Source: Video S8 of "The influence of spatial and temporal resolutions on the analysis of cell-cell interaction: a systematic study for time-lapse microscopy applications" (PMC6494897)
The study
The authors use simulated videos and real co-cultures of human cancer and immune cells to ask how pixel size and frame rate affect automatic cell tracking and measures of cell movement and interaction.

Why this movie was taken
It is one of six regions of interest (Videos S6-S11) from the control case of the on-chip experiment; a treated comparative case is in other videos. BT474 cells (HER2+ breast cancer line) and PBMCs (peripheral blood mononuclear cells from healthy donors) were mixed about 1:10 in a 3D collagen I gel inside a microfluidic chamber. Cells are unlabelled; this is transmitted light, grey scale, single panel. Each crop is centred on one target cancer cell, according to the paper. Images were taken every 20 s for 3 h at 0.454 µm per pixel, so the field is about 137 µm wide if not rescaled. The file has 541 frames, only about half distinct, so many repeat. No clock or scale bar is printed.

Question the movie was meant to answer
How do immune cells move around the target cancer cell without treatment, and do any stay near it, and for how long?

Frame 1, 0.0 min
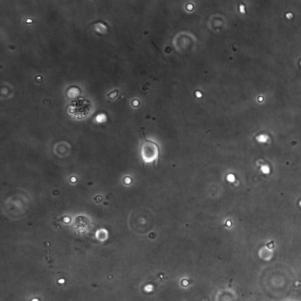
This is a small tumour microenvironment: HER2-positive BT474 breast cancer cells and about ten times as many blood mononuclear cells (mainly lymphocytes and NK cells, plus monocytes) share a 3D collagen I gel. In other work, T cells in 3D gels move fast by combining blebs and cortical contraction with adhesion to the matrix (PMC12994749); lymphocytes usually pause on cells they meet and move on unless receptors engage. With no treatment here, the movie probes this baseline: chance encounters, allogeneic recognition (if the donors are unrelated to the line) and natural NK activity.

At the start, the target cell is isolated and oval, and no immune cell is clearly attached. It is about twice as wide as the compact round cells, the ratio expected for a cultured breast cancer line beside leukocytes (medians 18.4 and 9.4 µm, PMC7782084), so those small cells are probably PBMCs. Fine threads leave the target at its upper left and lower right, in line with a thin curved line along its upper side, so it is probably already strung to the gel by membrane tethers or collagen fibres. The nearest PBMC lies about 16 µm away, centre to centre (if the video is unscaled). Most PBMCs are compact, though a few are elongated, which may mean they are polarised for migration. Two granular cells on the left, about as wide as the target, have smaller bodies beside them and may be stressed or dying. Defocused rings show cells at other depths, so apparent neighbours need not touch. One frame cannot reveal motility.

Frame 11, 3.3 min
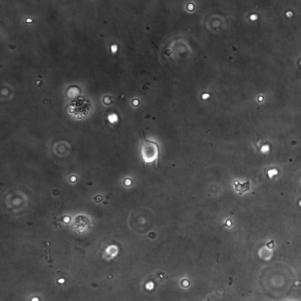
A motile subset of the presumed PBMCs is crawling while others stay put, so the population is not simply diffusing or being carried by drift. The cell right of the upper granular cell stretches away from it by 2.3 min, then rounds up further off. The bright-rimmed cell by the lower granular cell also pulls away, so neither stays beside it. Another cell, above and right of the target, draws out a thin rear tail, becomes two-lobed and compacts again. This cycle fits amoeboid migration, probably front protrusion followed by actomyosin contraction of the rear. Several round, haloed cells hardly shift and may be resting, trapped or dead.

Right of the target, one compact cell elongates by 2.3 min and becomes broad, granular and ragged by 3.3 min. It could be a spreading monocyte or a blebbing, dying cell; later frames should help.

The target keeps its outline and gains no clear contact. The line along its upper side stays fixed, weakening the idea of an active neighbour.

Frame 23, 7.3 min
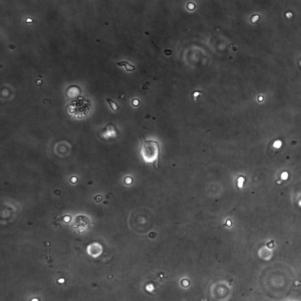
The motile immune cells keep crawling by repeated shape cycles, and the ragged cell right of the target now looks alive. It stretches at 4.0 min, gathers into a bright compact body by 5.3 min, turns ragged and two-lobed, then compacts again with almost no net travel. Such reversible change argues against the dying-cell reading; it is probably pushing out protrusions and retracting them without gaining lasting traction.

Its two neighbours do travel, heading away from the target, and the lower one trails a small rear piece, perhaps a uropod. The cell above and right of the target stays round until about 6 min, then protrudes and moves off, so pausing is part of the behaviour. The cell near the upper granular cell goes out and partly doubles back, a local search rather than a directed approach.

The target keeps its shape and gains no contact. One small round cell remains beside the lower granular cell, but its immobility could mean either adhesion or simple inactivity.

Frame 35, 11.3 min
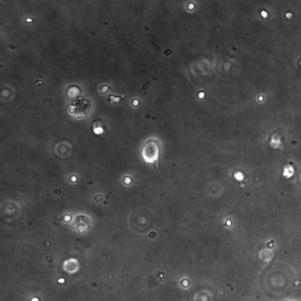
The motile immune cells are exploring the gel by brief runs, stalls and reversals, and they touch each other without stopping. The elongated cell above the target crawls down past a stationary round PBMC and meets a second elongated cell at about 10 min. Both then shift toward the upper granular cell, still close together, so this looks like a passing encounter rather than a stable synapse.

The cell above and right of the target goes out until 10 min, draws into two lobes, then backs up and rounds, probably because its contractile rear and protrusive front swapped or one protrusion won. The right-hand trio deforms constantly but hardly travels, so its earlier outward movement was not sustained retreat from the target. The bright-rimmed cell keeps one course, covering roughly 14 µm in 4 min if the video is unscaled.

The target stays uncontacted but loosens one end. By about 10 min the threads at its upper left are gone and its upper line has closed into a smooth arc over the body, while the lower-right thread remains. It has probably let go of one attachment, which makes the line more likely to be its own margin. The nearest motile cell, between it and the upper granular cell, compacts and edges away, giving no sign of attraction so far.

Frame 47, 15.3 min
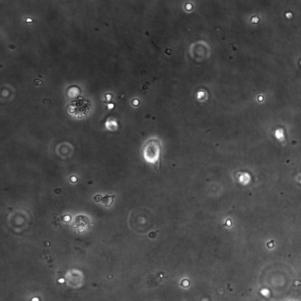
Round PBMCs that had sat still are starting to crawl. One below and left of the target switches at about 13 min: it loses its compact shape, becomes irregular and covers roughly 13 µm by 15.3 min if the video is unscaled, so some round, haloed cells are probably paused rather than trapped or dead. It heads away from the target and reaches a small, dark-edged body. At lower right, a rounded cell that had rested against another small body since the start also detaches at about 11.5 min, moves off and draws into a compact, then elongated body. Resting beside debris or a small cell is therefore a reversible state for it.

The immune cells also travel in depth. A defocused cell above and right of the target sharpens as it approaches a stationary round cell and overlaps it by 14.7 min. They may be touching, but projection alone could explain this.

The two cells by the upper granular cell remain together, so my "passing encounter" was premature; adhesion or chance crowding are both possible. The cell between them and the target reverses slightly toward the target but stops short, leaving the target uncontacted.

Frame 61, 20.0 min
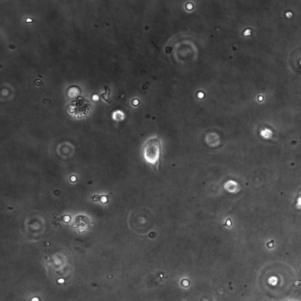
The immune cells continue to search without settling, and the two cells that overlapped above and right of the target part quickly. By 16.0 min the mobile one emerges below the stationary round cell, then travels roughly 20 µm in all by 20.0 min (if the video is unscaled) while drifting out of focus. It either passed at another depth or touched too briefly for a stable synapse.

Two cells of the right-hand group turn back toward the target side by some 6-7 µm, still well short of it, so their outward course was probably just one leg of a wandering path.

The pair by the upper granular cell loosens. One stretches toward that cell at about 17-18 min, then rounds up at its edge, apparently touching, while its partner turns ragged beside it. This may be the start of adhesion, but duration will tell. The recently activated PBMC below and left of the target recompacts at the dark-edged body and stays there.

The target remains uncontacted, and its nearest motile neighbour slides sideways, not closer.

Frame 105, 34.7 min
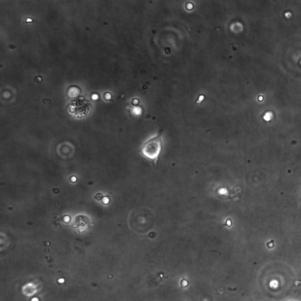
The target cell is reshaping with no immune cell visibly touching it. From about 20 min its upper margin tapers toward the upper right, by about 26-28 min its lower end is pointed, and by 30 min the oval has become a rounded triangle with a thread still leaving its lower tip. The line on its upper side now ends at the new upper-right corner, so it follows the cell's shape: it is probably the target's own membrane, or a fibre it pulls on. Slow cortical remodelling of a living tumour cell against attachments at opposite ends is the likeliest cause, not an attack.

Some immune cells migrate persistently: the defocused cell right of the target turns away and covers roughly 45 µm in 15 min (if unscaled), changing depth as it goes. The stationary round cell it earlier overlapped briefly becomes two-lobed and later elongates, so it is alive though parked.

Beside the upper granular cell, the rounded PBMC stays for the whole interval, supporting adhesion, though simple arrest could look the same. The target's nearest motile neighbour first heads that way, then reverses and reaches a stationary PBMC above the target, slightly closer to it but still separate.

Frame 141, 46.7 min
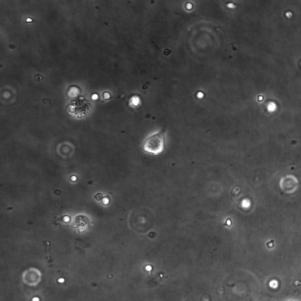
The control immune cells still probe and withdraw, and this interval brings the closest in-focus approach to the target so far. The target's nearest motile neighbour leaves the stationary PBMC above it and stretches toward the target by 40.7 min. At 41.0 min its body has already rounded back, but a small process or fragment stays ahead of it, some 2-3 µm from the target's upper margin (if unscaled), and is gone by 42.0 min. A protrusion pushed out and pulled in again fits best. The cell then retreats and ends rounded up over that PBMC. Touch lasting under about a minute cannot be excluded, but no holding contact forms; a chance reversal in a random search explains this as well as brief sensing would.

The target loses its lower thread by 36.7 min, and its body shifts about 2 µm toward its upper line. With nearby stationary cells unmoved, this is probably its own contraction after a lower attachment let go.

A previously round PBMC below the target starts crawling, elongates by 40.7 min and rounds up again by 44.7 min, roughly 18 µm away. The PBMC at the upper granular cell has now stayed over 25 min, strengthening the case for adhesion, though arrest remains possible.

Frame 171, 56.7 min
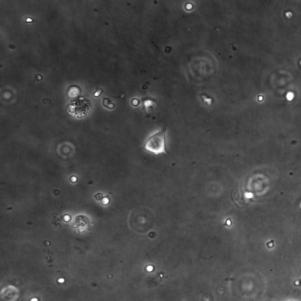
The PBMC that has rested at the upper granular cell for over 35 min is now loosening its hold. It stays round until about 55 min, then elongates and shifts about 2 µm (if unscaled). It is therefore still able to move, which favours reversible adhesion or a long pause over permanent arrest. Its partner bends and stretches nearby, gaining almost no distance.

The target's nearest motile neighbour slides off the stationary PBMC from about 50 min and stalls roughly 10 µm above the target, again without visible contact. From about 50 min the target draws out a new sharp corner at its lower right and straightens the side above it. The corner lies to one side of the lower tip it withdrew, so it is probably taking hold at a new site under slow cortical tension.

Migration continues at other depths: a defocused cell right of the target curves about 25 µm back toward it, but ends overlapping a bright PBMC, where contact cannot be judged. At lower right, a round cell parked until 53.3 min starts to crawl and leaves the field sideways by 56.7 min.

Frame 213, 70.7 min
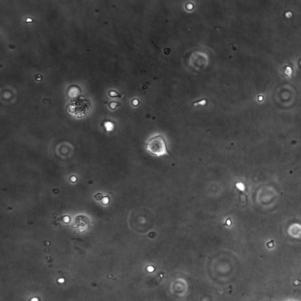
The immune cells are letting go of their longest associations, still without engaging the target. The PBMC parked at the upper granular cell detaches: it stretches along that cell's edge until about 61 min, then pulls clear by 63.7 min. That makes the roughly 40-minute stay a reversible pause or adhesion, with no visible damage from it. It then meets its old partner again, and the two appear overlapped at 66.0 min and stacked side by side afterwards.

The target's nearest motile neighbour slips around the stationary PBMC, then crawls away, ending about 20 µm from its start (if unscaled) and about 16 µm from the target's edge, against 10 µm before.

The target loses its upper corner only after 68.3 min and rounds up, keeping its lower point, from which a fine thread now runs outward. Its upper line shortens and curves with it, favouring its own membrane edge over an independent fibre; a released anchor probably let cortical tension round the cell.

At lower right, the bright PBMC and the overlapping defocused cell separate by 61.3 min, but the defocused cell returns and lies against it again from about 67 min. The PBMC splits into two or three beads joined in line at 68-70 min, then moves off its rearmost bead, which dims to a thin strand. This looks like squeezing through a tight pore with part of the rear left behind, rather than a lasting contact.

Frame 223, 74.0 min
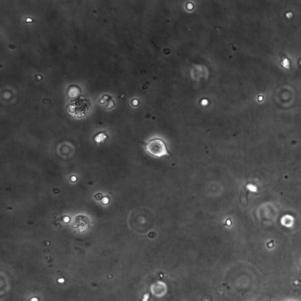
The immune cells keep making short-lived contacts elsewhere while the target goes on rounding up, alone. The target's upper edge draws in about 1.5 µm (if unscaled) and its upper line forms a smoother arc over the body, while the lower corner and its fine thread persist. This fits continued cortical tension against one remaining anchor. Its nearest motile neighbour crawls another 6 µm, mostly sideways but slightly farther away.

The pair beside the upper granular cell is more intimate: the two stretch and overlap, ending within one shared outline a few micrometres nearer that cell. Adhesion between them seems more likely, but overlap in depth is not excluded.

At lower right, the bright PBMC moves about 5 µm in two spurts while the strand stays in place and faint, so the strand is no longer being pulled along; membrane left on the gel is the likeliest reading.

Far below the target, a compact PBMC starts crawling at about 72 min, passes close beside an incoming, slightly defocused cell and continues 13 µm in all, showing no arrest.

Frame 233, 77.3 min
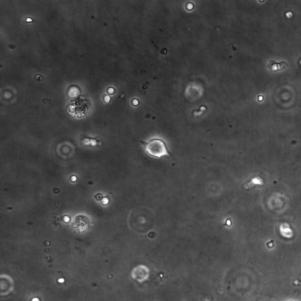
More of the parked immune cells are resuming movement, yet their contacts stay brief and the target is still untouched. A bright PBMC above and right of the target sits round until about 75 min, then becomes lobed and shifts about 4-5 µm (if unscaled), ending slightly closer to the target but still over 20 µm off. A defocused cell drifts toward it without overlapping, so contact need not have triggered the start.

The pair beside the upper granular cell, so entwined before, resolves by 76.0 min into two round bodies side by side, so they did not fuse or engulf one another. The target's nearest motile neighbour elongates and moves farther away.

The bright PBMC at lower right backs toward its strand, which is no longer visible by 74.7 min, then turns away; the strand was probably membrane, taken up again or faded, since a collagen fibre should have stayed.

The target shows a fine spike at its upper-left corner, faint from about 75 min and clearer afterwards, opposite the corner thread at its lower right. It has probably extended a new protrusion or re-anchored there, so it is once more held at two ends.

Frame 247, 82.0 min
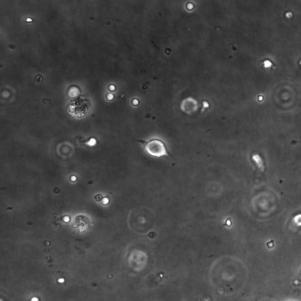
The immune cells go on crawling past one another without stopping, and still none engages the target. The newly awakened PBMC above and right of the target rounds up by about 79.7 min. The defocused cell drifting toward it then slides alongside, about 7 µm nearer the target (if unscaled) and sharper, so it is also changing depth. The two end side by side, perhaps touching. The PBMC has shifted away from the target and is lobed again, so this contact has not arrested it.

The bright PBMC at lower right, freed of its strand, rounds up by 79.0 min, then stretches, gaining about 9 µm. A defocused cell comes close beneath it, their outlines overlapping around 80 min, yet they move apart, probably passing at different depths. Left of the target, an elongated cell gathers into a compact body with almost no net travel: contraction without traction.

The paired PBMCs remain together. The target keeps its spike and lower corner, so that spike was no momentary flicker; a lasting protrusion or anchor is likelier.

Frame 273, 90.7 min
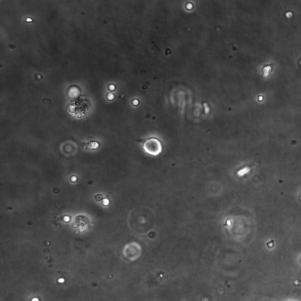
The target cell has let go of the lower corner that had anchored it through the last several intervals. The point and the fine thread beyond it persist until about 89 min and are gone by 90.7 min, leaving a round body drawn back toward its upper-left side by about 1.5 µm (if unscaled), where the spike still holds. No immune cell is near, so this recoil over a minute or two is probably its own cortical tension winning once an adhesion or tether released, which supports the earlier anchor idea.

The pair above and right of the target separates by 84-85 min. The lobed PBMC stays local, while its companion moves away and out of focus, so their contact, if any, lasted only minutes. A third, defocused cell then sweeps in from the right at about 6 µm/min, passes roughly 25 µm from the target centre to centre, and turns toward that PBMC, overlapping it at 90.7 min. Contact at the same depth remains uncertain.

The lower-right PBMC rounds, then stretches and crawls about 8 µm, slightly nearer the target but still over 40 µm away. Another cell below the target advances about 10 µm, then backs up, again fitting a wandering search.

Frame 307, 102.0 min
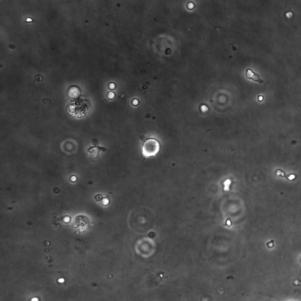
The immune cells still fail to convert encounters into stable contacts. Above and right of the target, the resident PBMC and the overlapping defocused cell are clear of each other by 93-94 min; the latter then stops about 9 µm away (if unscaled), with little further travel. A second defocused cell there migrates some 24 µm away from the target. The brief overlap makes passing at different depths more likely than adhesion.

At far right, a ragged cell approaches a small round PBMC by 96.3 min, flattens, then turns away with a pointed rear, suggesting repolarisation. A newcomer enters by 94.3 min and ends as two bodies joined narrowly: either one cell squeezing through a pore or two touching cells. Left of the target, the previously stalled cell compacts, then broadens into a dim body with thin dark arms by 102.0 min, probably spreading protrusions, though injury is not excluded.

The target, uncontacted, puts out a blunt corner at its lower left from about 95 min, across from the lower-right corner it had lost, while its upper-left spike shortens and its upper edge line stays. It is therefore not simply relaxing into a sphere; it is probably remodelling its cortex and taking hold at a new site.

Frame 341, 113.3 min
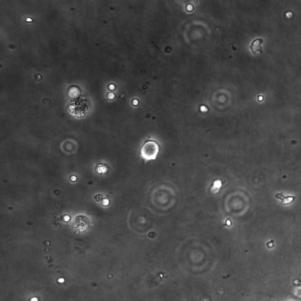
The immune cells keep searching in several planes. A defocused cell below the target migrates about 24 µm (if unscaled), slipping past another defocused cell and halving its projected distance to the target, to about 22 µm. Its blur widens, so it is probably changing depth and may not be approaching in 3D.

The left-hand cell draws its dark arms back into a bright body by 107 min, spreads briefly again at about 108-109 min, then compacts and crawls, about 6 µm from where it first compacted. This argues against injury and fits protrusions spreading and then being pulled in by actomyosin. At far right, the two joined bodies merge into one ragged outline by 105.7 min and compact by 111.3 min, so one cell squeezing through a pore is now likelier than two touching cells. The lower-right PBMC makes a small loop, ending slightly nearer the target but well short of contact.

The target, still untouched, now has two lower corners, with fine threads beginning beneath the left one, and shifts about 1.3 µm toward them. Its upper line moves too, supporting a membrane edge and cycles of anchorage and release.

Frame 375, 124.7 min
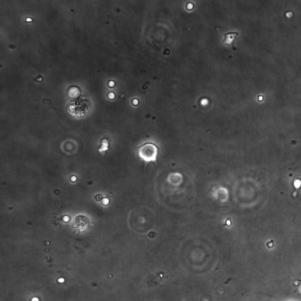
A migrating immune cell now makes a fast run past the target and slows near it, without visible contact. The defocused cell above and right of the target crosses the resident PBMC by 115.3 min, passes to the target's right by 119.0 min and slows below and right of it by about 122.7 min. It covers roughly 50 µm at about 6 µm/min (if unscaled), faster than most cells here, and comes nearer focus. It stops with a projected gap of about 10 µm; passing the target's side without turning in argues against strong attraction. The resident PBMC stretches during the crossing, then rounds.

The left-hand cell crawls about 10 µm, mostly past the target, still extending and withdrawing thin protrusions. The pair beside the upper granular cell opens a clear gap, so any adhesion was reversible.

The target keeps its upper line and sharpens its lower-right corner. Fine threads below it are probably retraction fibres or pulled collagen, supporting the anchor idea.

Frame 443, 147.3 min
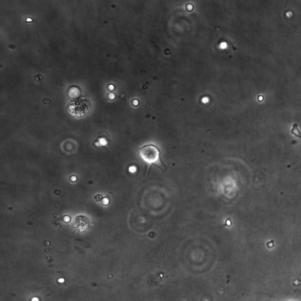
Immune cells now come right up to the target, and one stops beside it. Two cells travel together. A strongly defocused one passes under the target's lower edge at about 130 min, its blur overlapping the target in projection, so it lies at another depth. The other, which had slowed below and right, turns in after all: it slides beneath the target by 132.3 min, outlines nearly touching and crossing the line of its threads, and by 135 min is a compact, in-focus body. It then stays put to 147.3 min, about 4 µm from the target's edge (if unscaled). Their paths crossed, so the parked cell's identity is likely rather than certain. Arrest could reflect sensing or an ordinary pause; no contact or damage is visible. The defocused partner turns back and passes below the target again at about 142-144 min without stopping.

The target is changing too. From about 127 min, before the immune cell arrived, its upper-left margin flares into a point, which draws back after about 140 min. Threads beneath it lengthen to about 5-6 µm by 143.7 min, and its lower-right corner tapers outward. Because the body does not retreat, retraction fibres now seem less likely than filopodia-like protrusions or collagen aligned by traction. The early start and the direction of the flare, away from the parked cell, argue against a response to it.

Elsewhere, the left-hand cell deforms almost in place and the pair beside the upper granular cell draws closer again. Two defocused cells right of the target end overlapping in projection.

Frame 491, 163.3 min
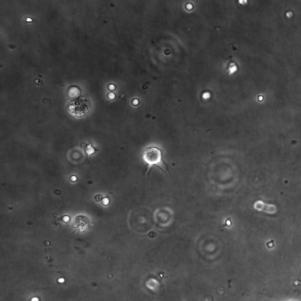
The immune cell that stopped beside the target has left, so this was a temporary stay, not a lasting engagement. It is already elongated and pulling away at 149.3 min, roughly 14 minutes after it compacted there. It then runs about 20 µm by 152.7 min (if unscaled), crossing a stationary defocused cell without stopping. It ends about 50 µm from its parking place, changing focus on the way. Such quick resumption favours an ordinary migratory pause, although brief sensing without commitment remains possible.

The target shows no visible damage. Its lower threads persist and their bases taper more strongly, while its body shifts about 1.3 µm toward them. This continued without the immune cell nearby, supporting autonomous protrusion or traction on anchored membrane or collagen.

The two defocused cells right of the target separate by 155.3 min, so their overlap was transient. One moves away, comes nearer focus and draws out into two joined lobes, probably squeezing through a constriction. The pair by the upper granular cell stays parked.

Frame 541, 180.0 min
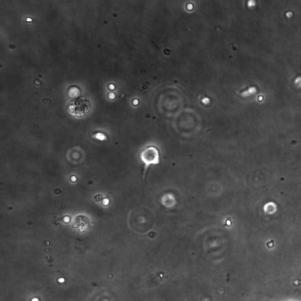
The target cell has probably just lost one of its lower anchors by itself. Both threads persist through 177.3 min, but the right one is gone at 177.7 min, its tapered base becomes blunt, and the body sits about 1 µm up and left by 180.0 min (if unscaled), most of that within a minute. The left thread remains and is longer, about 8 µm. This sudden recoil supports traction on an adhesion, with the surviving thread probably a stretched membrane tether or retraction fibre, so I played down retraction fibres too early.

No immune cell is near enough to explain it. Two defocused cells enter the space above and right of the target. One climbs about 30 µm, crosses the resident PBMC and then bends back toward the target, but both end over 20 µm away, centre to centre. The cell below loops and sharpens, stopping roughly 15 µm short. The two-lobed cell compacts, elongates into two lobes again and rounds up, consistent with one deforming cell.

Over three hours, this untreated target drew only brief visits, the longest about 14 minutes, with no clear contact or damage.

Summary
PBMCs and a central target cell share a 3D collagen gel without treatment. Motile PBMCs search through cycles of stretching, rounding, pausing and reversing, probably amoeboid crawling driven by protrusion and actomyosin contraction. The fastest moved at about 6 µm/min (if unscaled), often changing depth. About ten small round cells never left their places in three hours, but others that looked the same began crawling (at about 13 min, for example), so some inactivity was only pausing. One PBMC rested at the upper granular cell from about 19 to 62 min, then left.

The target reshaped throughout without visible contact. Fine threads held it at two ends from the start. It dropped the upper-left ones by about 10 min, became triangular over 20-30 min, lost its lower thread by 36.7 min, drew out a lower-right corner from about 50 min and released it by 90.7 min. It then put out a lower-left corner from about 95 min, grew two lower threads by about 144 min and lost one at 177.7 min. This probably reflects cortical tension acting against changing anchors. One PBMC, of likely but uncertain identity, parked about 4 µm away from about 135 to 149 min, then left. No target blebbing or lysis appeared.

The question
Immune cells mostly wandered past the target, approaching and retreating without sustained attraction. One pushed a small process to within 2-3 µm at about 41 min and withdrew it within a minute. A defocused cell overlapped the target's lower edge in projection at about 130 min, at another depth. The closest lasting visitor stayed about 14 min (135-149 min), without clear contact.

The movie answers partly. It shows the near-absence of lasting neighbours for one target over three hours. It cannot prove absence of contact, because one focal plane hides depth and unlabelled cells can swap identities when crossing. Nor is it the whole control baseline: in frames sampled from control Video S6 a small round cell sits close beside the target for all three hours, and in control Video S9 round cells lie against or over the target several times. In frames sampled from two comparative regions (Videos S12 and S13), bright motile cells press against the target repeatedly. That fits more engagement with treatment, but so few regions, sampled by eye, cannot establish an effect.

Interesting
1. Target anchorage. Repeated thread and corner loss with 1-2 µm shifts, and new corners at new sites, suggest traction on collagen or membrane tethers. I am fairly confident about autonomous tension, less about the thread's nature. Test with membrane and actin labels, collagen reflection imaging, laser cutting and myosin inhibition.

2. Lasting neighbours elsewhere. The PBMC that reached the small dark-edged body remained from about 15-20 min to the end, a small cell stayed beside the lower granular cell throughout, and the two PBMCs near the upper granular cell stayed side by side from about 76 min to the end, opening only a brief gap near 122 min. My repeated emphasis on brief contacts therefore fits the target better than the whole field. This could be adhesion, debris uptake or inactivity; confidence is low. Test with viability dyes, lineage markers and confocal stacks.

3. Scale and identity. Taken at the stated pixel size, the target measures only about 10-12 µm with its halo and compact PBMCs about 4-7 µm, both too small. Their ratio of roughly two matches a cultured breast cancer line against leukocytes (18.4 and 9.4 µm, PMC7782084), and targets in the other regions look similar in size. So the target is probably a cancer cell and every length and speed here may be underestimated, perhaps by about half. Test with a stage micrometer, and HER2 and CD45 staining.

